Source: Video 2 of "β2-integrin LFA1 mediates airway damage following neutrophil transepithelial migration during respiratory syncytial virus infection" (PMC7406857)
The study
The authors grow primary human nasal airway epithelial cells on the underside of porous membrane inserts at an air-liquid interface for 28 days until they are ciliated, infect them apically with GFP-tagged RSV A2 or mock-infect them for 24 or 72 h, then add purified human blood neutrophils to the basolateral side and follow them as they cross the epithelium.

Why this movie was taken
It is the time-lapse cited in the part of the study that examines the epithelial layer during neutrophil migration across RSV-infected cultures. The file has no caption of its own; RSV infection (probably 72 h) and added neutrophils are inferred from the text. It is a single greyscale transmitted-light view with no fluorescence visible in the frames supplied. 31 frames; the interval and total duration are not stated. Scale bar 50 µm. A colour bar labelled "Time" is printed at lower right, without numbers.

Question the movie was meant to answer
Does the appearance of the epithelial layer and its cells change over the recording, and if so how, when and where?

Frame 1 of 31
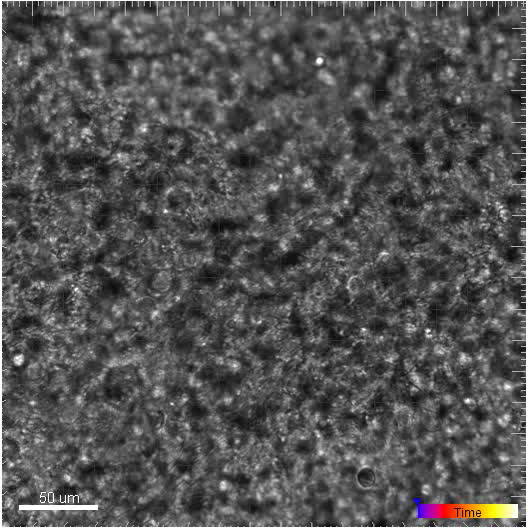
This is a human nasal airway epithelium, a pseudostratified sheet in which ciliated and secretory cells face the air and basal cells anchor them to the support. Tight and adherens junctions hold it together as a barrier while cilia sweep mucus away. RSV infects mainly the ciliated cells from the apical side. Infected epithelium releases chemokines such as CXCL8 (PMC5928117), which draw neutrophils across from the basolateral side, as from blood into the airway lumen. Neutrophils squeeze between cells and can release proteases and oxidants, so the experiment asks whether the layer holds up under infection plus traffic.

At the start the layer looks continuous: a dense, fine-grained mosaic covers the field with no obvious gap or detached patch. The grain probably combines crowded apical surfaces, cilia and organelles, with the porous membrane adding texture. Part of the sheet is blurred, consistent with an uneven surface lying partly out of focus. A few rounded profiles stand out, the clearest about 12 µm across, which could be a neutrophil or a rounded or shed epithelial cell; without a label, I cannot tell. Infection itself is not visible here. One frame cannot show ciliary beating, but the paper's Video 1 shows this same field in the same state, with a shared rhythmic motion over roughly three quarters of it, so the layer very probably starts out intact and actively ciliated.

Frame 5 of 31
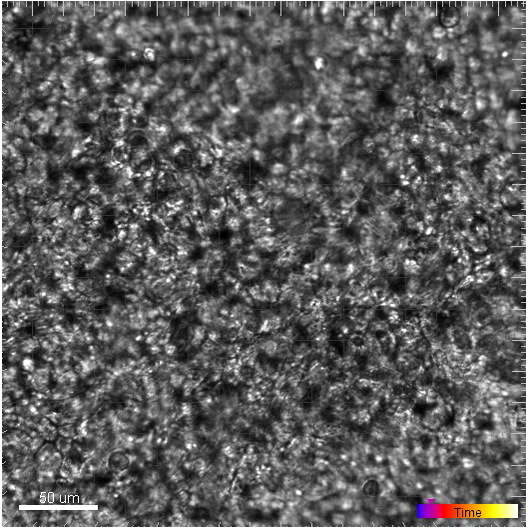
The epithelium stays continuous, but its surface is probably becoming more uneven as cells shift, swell or begin to round. Across the sheet the fine grain gives way, over successive frames, to coarser, more contrasted texture, and near the lower-left margin dark, branching seams between cells persist from frame 2 onward. Those seams could be junctional borders becoming deeper or starting to separate, although a change in the height of the layer relative to focus could produce both effects.

More rounded profiles are now distinct, including a loose group in the upper-left part of the sheet and a ring near the seams. They may be arriving neutrophils or epithelial cells rounding up. Those in the upper-left group change from frame to frame, so I cannot follow one cell through the layer or show that it crossed. Two compact bright bodies stay close to their starting places, so the sheet has not slid far. No hole or detached patch is visible, and barrier function cannot be read from this view.

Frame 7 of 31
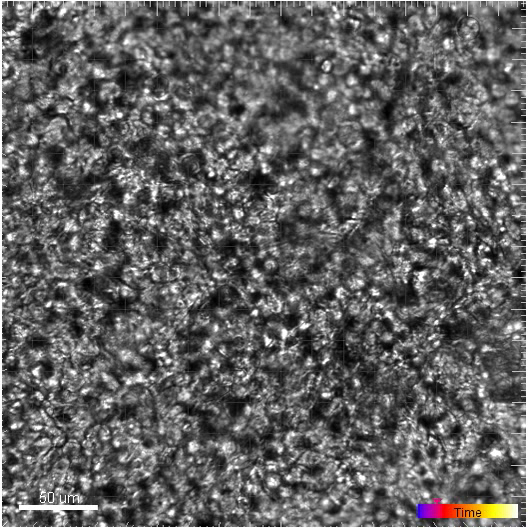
The layer remains closed, but its upper region is taking on the coarse, pebbled look already seen elsewhere: small rounded profiles now stand out where that part of the sheet was blurred. Apical cell tops may be swelling or rounding. However, the sheet and its support have shifted together, by about 8 µm since frame 5 and 5–6 µm in the last step alone. That is movement of the whole sample rather than of cells, and a change in its height could be bringing a different level of the cells into focus.

Some rounded cells behave as if loosely held. One near the upper-right edge moves roughly 14 µm over two frames, about 7 µm of it relative to the sheet around it, and the two rings near the lower margin disappear, one by frame 6 and the other by frame 7. Neutrophils crawling or changing depth would fit, as would shed epithelial cells drifting. A compact bright body in the upper left becomes ring-like at frame 6 and is then lost, while the two that marked the sheet earlier travel with it.

The lower-left seams persist without clearly widening, which gives no support yet for progressive separation of junctions.

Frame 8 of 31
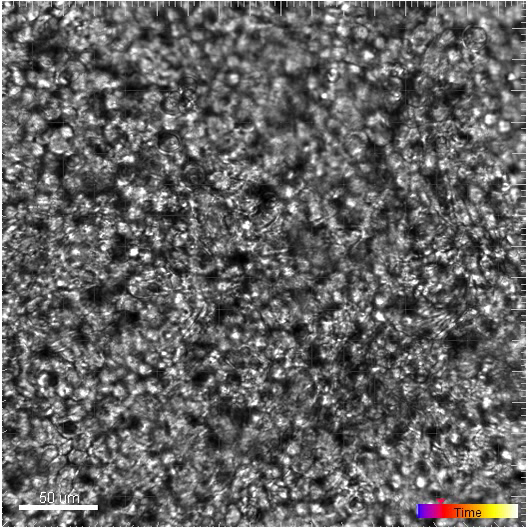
The epithelium remains a continuous sheet, but more rounded cells are appearing in or on it. A sharp ring about 13 µm across now stands out in the upper-left part of the sheet where none was distinct before, with a looser pair of rounded profiles just above it. Arriving neutrophils would fit, as would epithelial cells rounding up or being shed; one frame cannot separate arrival from a change of depth.

The whole field, support included, also shifts by roughly 7–8 µm in the same direction as before, so this is the sample moving rather than the tissue contracting. A faint ring below the new one persists and travels with its surroundings, as does the rounded cell near the upper-right edge, so over this interval that cell shows no clear crawling of its own.

The upper region looks more pebbled, and fine curved striations are clearer on the right, possibly stretched cell borders or mucus strands, though refocusing as the sample moves could reveal both. The lower-left seams outline small cells but have not opened into a gap.

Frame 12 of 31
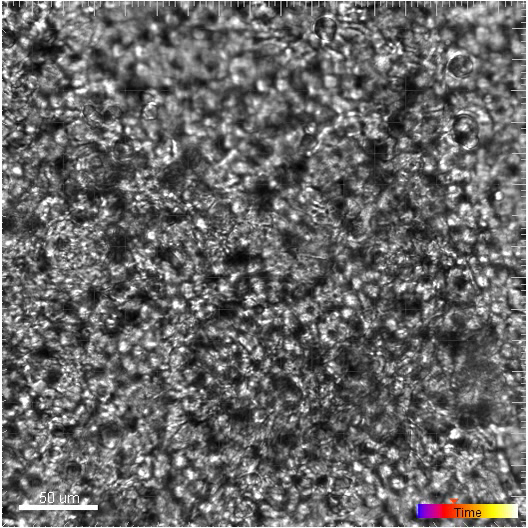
The tissue has begun to move over its support, and a first small opening appears at its edge. The sample's earlier slide has stopped: the fixed background pattern shifts less than about 1 µm between frames 8 and 12, so cell displacements now are real. Two rounded cells near the upper-right edge drift steadily toward the middle of the sheet, the upper by roughly 20 µm since frame 8 and the lower by about 17 µm since frame 9. At about 15–17 µm they could be shed epithelial cells or neutrophils.

Rounded cells are also more numerous. The loose upper-left group grows to five or six profiles by frame 10, and from frame 11 to 12 four neighbours keep their spacing while moving about 12–13 µm together. Carriage by the layer would fit, as would fluid or mucus pushed by cilia.

Near the lower-right edge a pale notch some 15–20 µm wide with a sharp dark border has come into view beside a smooth, dim area. It may be the first exposed support, or a dip in the layer. The lower-left seams are no longer distinct from frame 10 and the upper-left sheet has blurred again, so height or focus explains both better than progressive opening of junctions there.

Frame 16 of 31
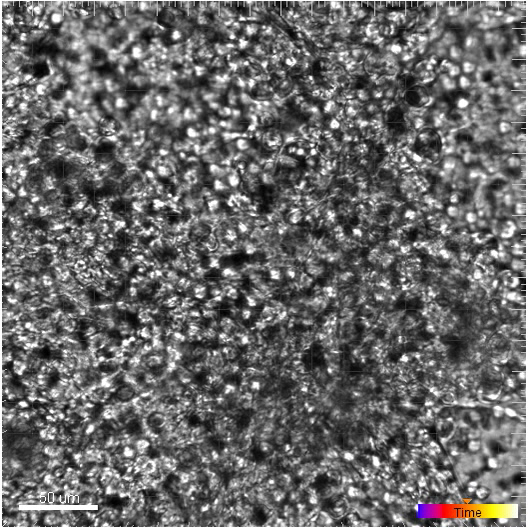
The epithelium is now drawing in on itself and opening at two places along its right side. The rounded cells near the upper-right edge travel about 24–30 µm inward since frame 12, the upper one also moving downward, while the sharp boundary near the lower-right edge moves about 40 µm inward and upward. The support shifts by only about 1 µm over the same frames, so this convergence belongs to the tissue and suggests that the layer is contracting or folding, steadily rather than in one jump. Actomyosin tension pulling on weakened junctions or anchorage could do this, though neither is visible.

Behind the lower-right boundary a pale area, now about 50–55 µm across, has come into view with a few rounded cells along its rim. Outside the upper-right cells a strip of blurred, evenly sized bright spots widens from roughly 25 to 50 µm. Both are probably exposed porous membrane behind a retracting edge, although a lower, out-of-focus part of the layer could look similar.

In the upper-left group, two rounded cells close from about 30 to 15 µm apart, so cells there are not merely carried along together: tissue shortening or crawling may contribute. Whether they are neutrophils remains unresolved.

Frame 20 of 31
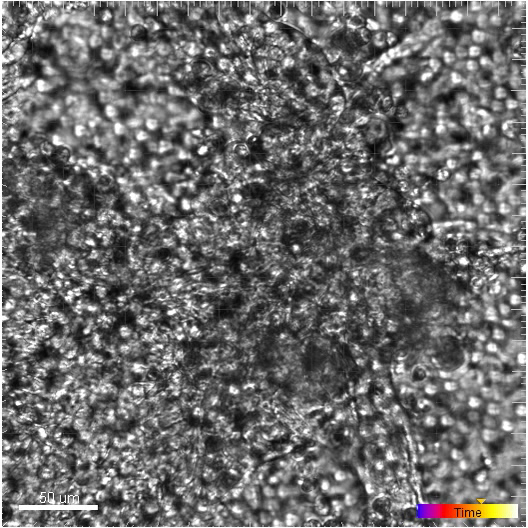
The epithelium is now losing its continuity: the sheet is pulling away from its surroundings and gathering into a denser, probably thicker mass. Along the right side, separate pale areas have joined into a strip roughly 50–100 µm wide, while the sheet beside it darkens, as piled-up cells that scatter more light would. The regularly sized bright spots in the strip, about 7 µm apart, are probably out-of-focus membrane pores, though a thin layer of remaining cells could look similar.

A second clearing in the upper left gains sharp rims by frames 18–19. Rounded cells on its left rim retreat about 30 µm while its right rim shifts a little the same way. The support moves less than 2 µm, so both movements are the tissue's own and the opening widens because the left rim moves further. Focus change alone cannot explain this. A third clearing opens at the lower margin from frame 18 and by frame 20 is about 70 µm wide under an arched rim, so the sheet is failing on three sides.

Cords 50 µm or longer still tether the sheet on the right, probably stretched cells or mucus under tension. Contractile pull exceeding adhesion would explain this; whether virus, neutrophils or handling weakened anchorage cannot be told without a control.

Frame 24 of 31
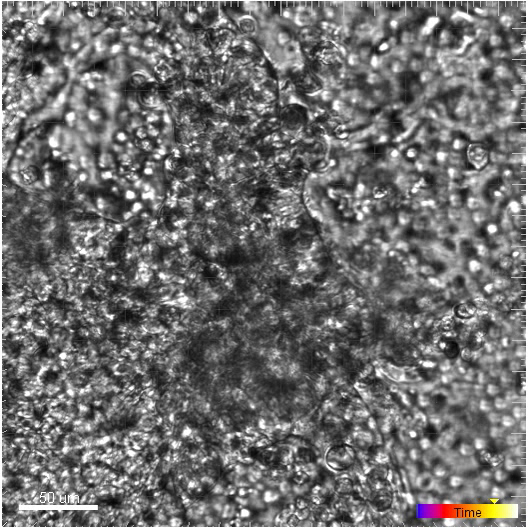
The epithelium keeps retracting, and its right edge is now the most active. At mid-height this edge withdraws roughly 65–70 µm, at 12–20 µm per frame, widening the cleared strip there to about 140 µm. The upper-left clearing's right rim shifts only about 15–20 µm the same way, so the tissue bridge between the openings narrows from about 120 to 90 µm. The support beneath stays within about 2 µm, so none of this is drift. The sheet is compacting, probably as contraction outpulls its anchorage. The smooth, curved rim of the upper-left clearing, sharpest at frame 23, suggests tension along the free edge, though actin is not visible.

At the lower clearing the rim sharpens and lies slightly further in by frame 23, then rounded cells and debris crowd along it at frame 24. One cell there is about 18 µm across, larger than a typical neutrophil, so probably a shed or swollen epithelial cell.

The right-hand cord fades, with rounded cells left near its former attachment, so it may have detached or left focus. A cluster of bright spots in the upper-left opening moves with the rim while the support holds still, so it is probably a remnant of cells rather than pores, and stripping there is incomplete.

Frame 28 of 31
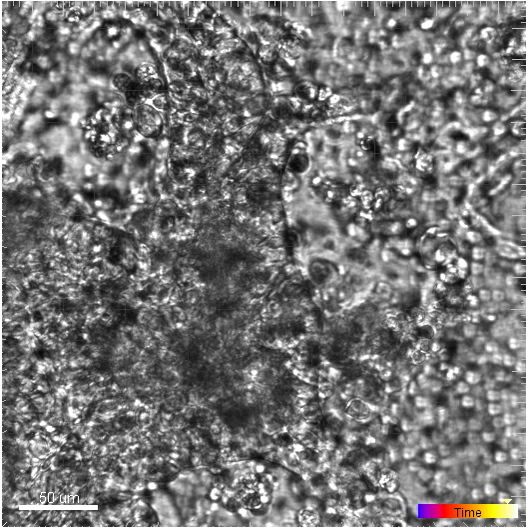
The epithelium is still held as a compact mass, but its right edge has slowed and its lower margin is being reshaped. At mid-height the right edge withdraws only about 12–15 µm, against 65–70 µm before, while the upper-left opening's rim barely moves; the bridge narrows to about 75 µm. Remaining anchors or crowding of piled-up cells probably now resist the contraction. A tapered tether still projects at upper right, with a smooth concave rim beside it, as expected of an edge under tension between attachments.

From frame 27 the rim of the lower clearing, which had been crowded with rounded cells, stands out as a smooth arch about 100 µm wide. Its crest lies no further in than at frame 23, and probably about 10 µm less, so this edge is rounding up and widening rather than newly tearing. Lower right, the area of evenly sized, blurred spots expands, which supports exposed porous membrane.

Granular clumps about 30–40 µm across sit in the upper-left and lower clearings, so not all bright spots there are pores. They could be blebbing or dying epithelial cells, or neutrophils, which gather in clusters on similar cultures (PMC7307165).

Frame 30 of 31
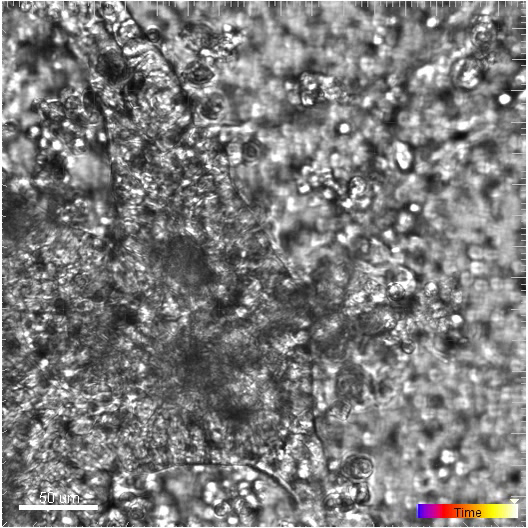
The sheet is still being pulled, but strain has moved from narrowing the tissue bridge to dragging its upper part sideways. Both rims of the bridge travel about 35–40 µm left, a little faster in the second step, so its mid-height width stays near 75 µm while its upper end narrows and tilts. Lower down, the right edge shifts less than about 10 µm. A granular clump near the tether also stays almost in place as the adjacent rim leaves it behind, so whole-field drift cannot explain this. Firmer anchorage below and tension from tissue beyond the upper-left view would fit, so the slowing at frame 28 was temporary and local.

The lower clearing widens leftward to roughly 115 µm beneath a smooth arch, though its crest hardly moves. The tether is thinner and fainter, either failing or out of focus. Rounded cells and clumps remain along the rims, probably including shed epithelium; neutrophils cannot be distinguished.

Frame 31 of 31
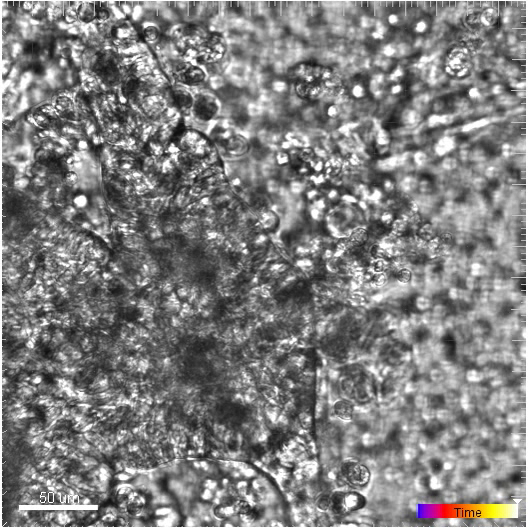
The epithelium finishes as a retracted, dense sheet whose movement has slowed, while the debris it left behind is still being rearranged. Both bridge rims shift only about 5–7 µm left, keeping it near 75 µm wide, and the lower right edge barely moves, consistent with remaining anchorage there. The thin tether at upper right is no longer visible, and a rounded shoulder bulges where it joined the rim; this favours release of tension, though the tether may simply have left focus.

In the right-hand clearing, granular clumps and small rounded cells regroup, and streaks up to about 95 µm long appear. Shorter strands crossed the same clearing at frames 24 and 28, so these are probably mucus or stretched cell remnants that come and go, but tension cannot be separated from fluid flow or refocusing.

Overall, a continuous layer opened on its right, upper-left and lower sides and compacted, with most retraction after frame 12. Contraction outpulling adhesion fits best. In similar nasal cultures neutrophils lower the tight-junction protein ZO-1 and increase loss of RSV-infected cells within 1 h (PMC7307165), but here the parts played by neutrophils, virus and handling remain unresolved without a control.

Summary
Airway epithelium stays a barrier because junctions hold its cells together and basal anchorage resists their actomyosin tension. When tension exceeds adhesion, the sheet tears and recoils. This movie fits that sequence, though neither junctions nor actin are visible. The frame interval is not stated, so times are frame numbers.

In frames 1–8 the layer is continuous, its texture coarsens and rounded cells become distinct; the whole sample slides during frames 5–8, so refocusing may contribute. After frame 8 the support stays within about 3 µm, so later movement is the tissue's own. By frame 12 rounded cells drift inward and a small pale notch shows at the lower right. By frame 16 cells at upper right and a boundary at lower right have converged, with pale areas behind both. By frame 20 clearings have opened on the right, in the upper left and, from frame 18, below. The right edge then withdraws about 65–70 µm by frame 24 and slows by frame 28, while the lower rim becomes a smooth arch. The upper tissue bridge is dragged left through frame 30. By frame 31 a dense sheet remains, about 75 µm wide at the bridge, with smooth rims and clumps of cells left outside.

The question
Yes, the epithelial layer changes profoundly. It is closed through about frame 11, opens at the right edge during frames 12–16, has clearings on three sides by frame 20, and retracts fastest on the right during frames 20–24. Cell appearance changes too: rounded cells and granular clumps become prominent, especially along the rims.

The movie answers the descriptive question clearly for the layer (compare frames 8, 16, 20, 28 and 31) and partly for its cells, because neutrophils and shed epithelium look alike. It does not show the cause: infection and neutrophils are unlabelled, and neither companion movie is a control. In similar nasal cultures, neutrophils reduced ZO-1 and increased loss of RSV-infected cells within 1 h (PMC7307165), and RSV alone detached cells from a simpler epithelial layer (PMC5928117), so both are plausible here.

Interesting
First, retraction is uneven: the right edge moves quickly and then slows, while the lower right edge holds as the upper bridge is dragged left. Anchorage may be patchy, perhaps following surviving basal cells. I am confident of the pattern, because the support holds still, and unsure of the reason. Labelling integrin β4 and keratin 5, or inhibiting myosin with blebbistatin, would test it.

Second, the free rims become smooth arcs between attachments, and a tapered tether disappears as its base rounds into a shoulder (frames 28–31). This suggests line tension, possibly from an actin cable; I am moderately confident of tension and much less of a cable. Live actin imaging and laser cutting of a rim or tether would test it.

Third, granular clumps about 30–40 µm across collect in the clearings (frames 28–31). They could be dying epithelial cells or neutrophil clusters; I cannot choose between them. In the paper's Video 3, another view, a GFP-positive and so presumably infected cell beside a pale area loses its GFP within about 10 min, from 1 h 44 min, as a leaking or lysing cell would. EpCAM, CD66b and a death dye, compared across mock, virus-only and neutrophil-only cultures, would separate these.

